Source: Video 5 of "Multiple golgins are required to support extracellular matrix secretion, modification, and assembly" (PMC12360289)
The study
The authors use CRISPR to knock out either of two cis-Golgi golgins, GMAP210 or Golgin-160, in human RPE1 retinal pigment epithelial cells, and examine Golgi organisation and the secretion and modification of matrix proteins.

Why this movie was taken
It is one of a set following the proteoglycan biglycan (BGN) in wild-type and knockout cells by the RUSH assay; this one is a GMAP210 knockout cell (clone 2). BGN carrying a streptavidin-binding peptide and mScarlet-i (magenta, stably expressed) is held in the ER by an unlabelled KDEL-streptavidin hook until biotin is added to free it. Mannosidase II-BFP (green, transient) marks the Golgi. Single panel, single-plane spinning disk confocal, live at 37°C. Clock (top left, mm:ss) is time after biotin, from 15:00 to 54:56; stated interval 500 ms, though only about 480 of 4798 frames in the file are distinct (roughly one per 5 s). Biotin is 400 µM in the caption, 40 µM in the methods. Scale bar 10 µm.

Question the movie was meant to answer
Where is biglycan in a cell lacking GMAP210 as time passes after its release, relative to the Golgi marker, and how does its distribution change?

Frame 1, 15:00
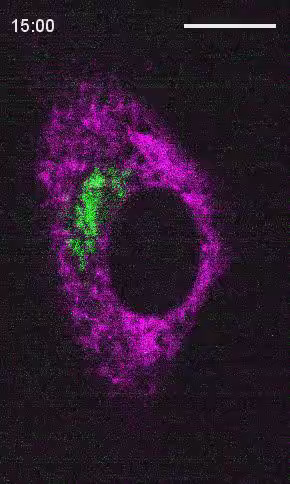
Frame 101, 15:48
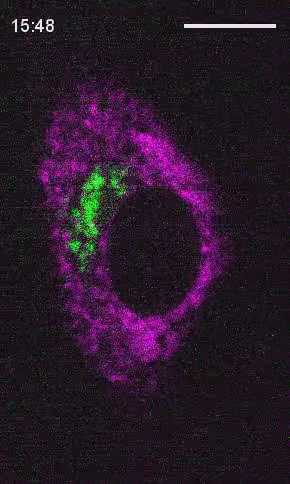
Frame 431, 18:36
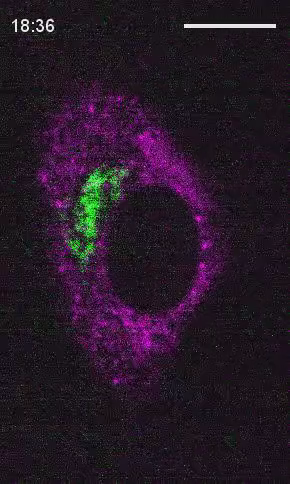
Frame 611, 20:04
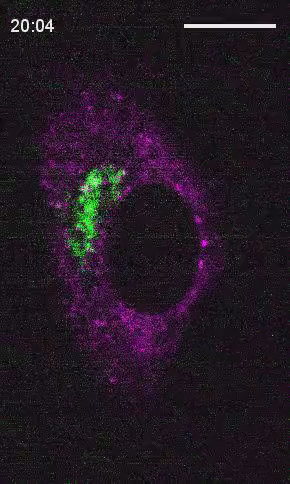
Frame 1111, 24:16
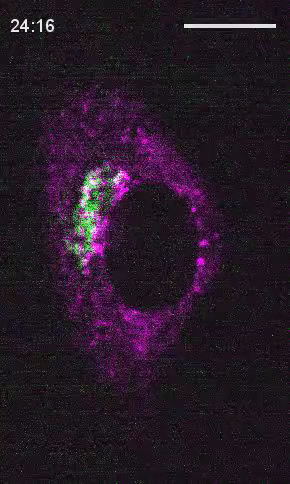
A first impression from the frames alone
One pre-Golgi site holds its place for about 24 minutes and enlarges while the ER around it drains. Seen: the punctum is present at 15:00, stays near one place, takes in a neighbouring spot around 32:28, enlarges and elongates from about 34:52, then splits and loses most of its signal by 38:52. It is most conspicuous after much of the ER has dimmed. Known: exit sites can be long-lived, but cargo normally passes through them and on to the Golgi; GMAP210 captures incoming membranes and its loss slows transport to and from the intermediate compartment. Inference: this may be an intermediate compartment that keeps filling because onward transport is poor, rather than a simple exit site in steady flow. It could also be an aggregate or a degradative compartment.

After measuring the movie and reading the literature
A long-lasting cargo spot beside the nucleus
In one cell lacking GMAP210, a spot of newly released biglycan beside the nucleus stayed put for over 20 minutes, grew about 2.5-fold, then split and lost over half its signal; the one wild-type cell has shorter-lived similar spots, and two cells cannot tell whether the missing protein is the reason.

Neither the identity of this spot nor a role for GMAP210 can be settled from these movies: there is one biglycan cell per genotype and no marker of exit sites, intermediate compartment or lysosomes. What can be settled is whether the event happened.

It did, once, in one knockout cell. After release from the ER, biglycan collected in beads along the nuclear rim. The brightest tracks from the first frame, though for two or three minutes it barely stands out from bright ER. Its signal rises from about 2980 to 7350 by 36-38.5 min as nearby ER falls from 75 to 30; a neighbour joins at about 32:30; its area grows by half; between 38:24 and 38:52 it divides and loses more than half its signal. ER and Golgi signals are flat across that loss, excluding bleaching and general defocus, but one optical plane cannot tell departure from moving out of view. Neighbouring beads also rise and vanish abruptly.

Comparison with wild type is mixed. In an equal 30-minute window, 16 of 92 wild-type tracks and 10 of 71 knockout tracks exceed 10 min, with medians of 3.6 and 3.2 min. Two wild-type rim spots last 15-16 min, and four of four peripheral spots followed grow 1.4-2.1-fold. So persistence and growth occur with GMAP210 present. Against an ordinary explanation, the knockout has more tracks beyond 15 min (8 versus 4) at three of four thresholds, and the two wild-type rim spots hardly grew. The knockout ER also drains far more slowly. Sites may persist because supply persists, but slow drainage might itself be genotype-linked.

Two wild-type spots that last 30 min carry strong mannosidase II; this spot has little, so they are not matched controls and it is probably not a Golgi fragment. My inference is an exit site with its intermediate compartment.

The paper calls biglycan puncta presumed exit sites, finds no significant transport difference, and prints this cell with the rim beads unmarked. It reports that some SPARC puncta in knockouts persist and lack mannosidase II, so this kind of event is partly reported. Long-lived exit sites are known, as is slowed transport after GMAP-210 depletion. What remains is a biglycan time course of growth, fusion and fission at one site: a modest example of a known kind. The deciding experiment is dwell time relative to ER drainage in many marked wild-type, knockout and rescued cells.

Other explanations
(1) Intermediate compartment filling because GMAP210 loss slows onward transport, about 17%. For: known ER-ERGIC and ERGIC-Golgi delay after depletion (PMC4406126); KO tail beyond 15 min; rim growth in KO but not in 2 of 2 WT rim spots. Against: similar persistence to 10 min in WT; Golgi arrival and transit not significantly different; extracellular/intracellular biglycan ratio not significant. Not testable from one cell each.
(2) Small peripheral Golgi element, about 10%. For: green excess 5-7 at rim spots versus about 0-3 on bare rim; WT mannosidase-positive spots persist and grow. Against: weak and flat as red rises 2.5-fold; bleed-through or compression possible.
(3) Aggregate or degradative compartment, about 6%. For: static, bright. Against: fuses, splits and loses over half its signal in under a minute. No LAMP1 or ER-phagy marker.
(4) Several unresolved sites overlapping, or the rim moving in and out of plane, as the whole account, about 5%. It probably contributes to the late area gain and the 38:40 loss. Against: ER and Golgi stable across the drop.

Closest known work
Nearest: PMC12360289 (source, opened): persistent ManII-negative SPARC puncta in golgin knockouts. Same kind of structure; cargo differs and no dwell or growth is measured in the passages read.
PMC7390636 (opened): synchronised cargo leaves while COPII remains at stable exit sites, described as long-lived. Differs: 2 min tracking movies, no golgin loss.
PMC10709328 (opened): numerous exit sites outlast 10 min imaging; follows COPII subunits, not cargo build-up.
PMC4406126 (opened): GMAP-210 depletion slows ER-ERGIC and ERGIC-Golgi transport of VSVG; no single-site dwell time in passages read.
PMC10112967 (abstract only): exit-site components fuse under stress.
PMC9585722 (abstract only): mammalian exit sites expand into cargo-filled tubular networks.
Left as new: only a biglycan time course of growth, fusion and fission at one site in one knockout cell.

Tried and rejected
My first comparison used unequal movie lengths (40 min KO, 30 min WT) and gave matching counts (16 and 16 >10 min); I replaced it with an equal 30 min window at four thresholds, which showed the KO excess beyond 15 min. Display contrast differs between movies, so thresholds are not strictly equivalent. The stricter green filter did not remove the small mannosidase-positive WT spots, so those were set aside by their own measured green and Golgi-edge KO tracks by position: a manual, unblinded step. First linking attempt was unusable (tracked clock and scale bar). Late values of the y=262 track are the main spot's. WT track 'p172' ends in mannosidase-positive membrane after about 29 min; its later values were not used. Green excess was too weak and flat to identify a Golgi element. ER patches contain some spots. Two searches for primary work on stationary mammalian ERGIC clusters found no opened match.

